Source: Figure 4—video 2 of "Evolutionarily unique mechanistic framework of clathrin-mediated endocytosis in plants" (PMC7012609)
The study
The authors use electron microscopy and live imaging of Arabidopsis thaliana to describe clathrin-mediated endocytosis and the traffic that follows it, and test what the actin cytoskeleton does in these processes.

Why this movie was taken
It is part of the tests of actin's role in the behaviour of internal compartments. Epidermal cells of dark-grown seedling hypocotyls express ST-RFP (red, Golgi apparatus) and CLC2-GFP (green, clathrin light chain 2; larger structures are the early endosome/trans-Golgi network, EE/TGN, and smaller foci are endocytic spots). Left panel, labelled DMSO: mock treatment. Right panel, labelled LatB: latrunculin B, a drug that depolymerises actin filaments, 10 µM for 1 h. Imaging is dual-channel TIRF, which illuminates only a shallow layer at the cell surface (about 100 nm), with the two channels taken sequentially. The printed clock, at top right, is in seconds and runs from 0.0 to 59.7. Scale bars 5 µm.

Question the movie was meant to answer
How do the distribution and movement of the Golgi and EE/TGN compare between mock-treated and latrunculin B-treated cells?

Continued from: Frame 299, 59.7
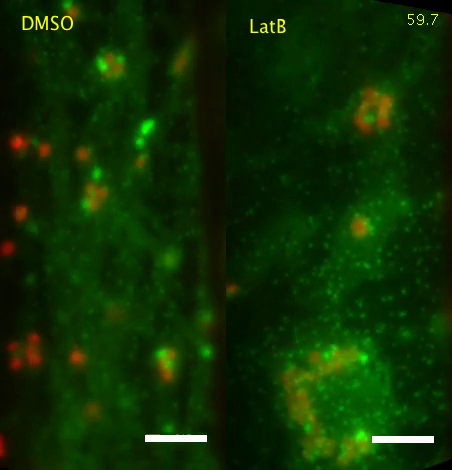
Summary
Hypocotyl epidermal cells appear to keep Golgi and EE/TGN dispersed by actin-dependent transport, probably through myosin XI pulling organelles, driving streams, or both. In the mock-treated cell, organelles rested, sprinted and stopped independently, with runs usually at 1–4 µm/s and one at 7.7 µm/s (6.9–7.8 s). They followed a few branching routes, descending mainly on one side of the cell and climbing mainly on the other. Fast-moving Golgi close together nearly always went the same way; a group split in opposite directions (49.5 s) and a Golgi reversal (35.7 s) were exceptions. Clusters formed where fast organelles caught slow ones, then opened into files or branches (10.8, 26.4, 49.5 s). CLC2-rich EE/TGN often accompanied Golgi, but pairs separated (5.1, 8.7 s), one EE/TGN visited two Golgi in turn for 2–3 s each (34.2–40.2 s), and free EE/TGN joined groups (29.1, 59.7 s). Some bodies faded and others sharpened, probably by changing depth.

In the LatB cell, Golgi and EE/TGN were already gathered into a group, a lone body and an arc at 0.0 s and only jostled until 59.7 s. CLC2-rich spots faded and brightened within the Golgi group, and small membrane CLC2 foci kept disappearing and being replaced.

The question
Mock-treated Golgi and EE/TGN are scattered and make long, intermittent runs. LatB-treated compartments are clustered and nearly immobile. In 3 s, tracked mock Golgi moved a median of 0.8 µm and 23% moved over 2 µm; in LatB the values were about 0.1 µm and 1%. Comparing 0.0, 13.5, 32.1, 42.6 and 59.7 s shows mock organelles rearranged each time, whereas the LatB group, lone body and arc keep their places.

The movie answers the comparison clearly for these two cells. It answers the mechanism only partly: actin and myosin are not imaged, clustering happened before recording, deeper organelles are invisible, and replicates and washout are absent. After LatB, about half the membrane foci remained in place after 6 s and few after 20 s, so clathrin sites still turn over, but vesicle uptake itself is not measured.

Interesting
1. Golgi–EE/TGN contact looks reversible, and either partner can leave (5.1, 8.7, 34.2–40.2 s). In Arabidopsis root cells, clathrin-bearing TGN is known to detach from the Golgi as an independent compartment (PMC7997971). Brief encounters might allow cargo exchange. I am confident about separation, but not about exchange. Simultaneous two-colour volumetric imaging with photoconvertible cargo could test it.

2. LatB-treated Golgi stay together in a ring-like group with CLC2 signal among them, clearest at 13.5 s and still present at 59.7 s. Actin-independent tethers may hold them, or they may merely be trapped in a cytoplasmic pocket. The stability is clear; its cause is uncertain. Electron tomography, laser-trap pulling and loss of candidate Golgi tethers would distinguish these. A nuclear marker would show whether the arc surrounds the nucleus.

3. Traffic is sorted into a descending and a climbing side. This could reflect actin bundles of opposite polarity, circulating cytoplasm, or streams that follow such bundles; in Nicotiana leaf cells Golgi move at much the same speed as an inert flow tracer (PMC4591342). Individual starts, overtaking and the reversal argue for direct pulling of at least some organelles, with moderate confidence. Imaging actin and passive tracer particles alongside Golgi, in wild type and myosin XI mutants, could separate these.

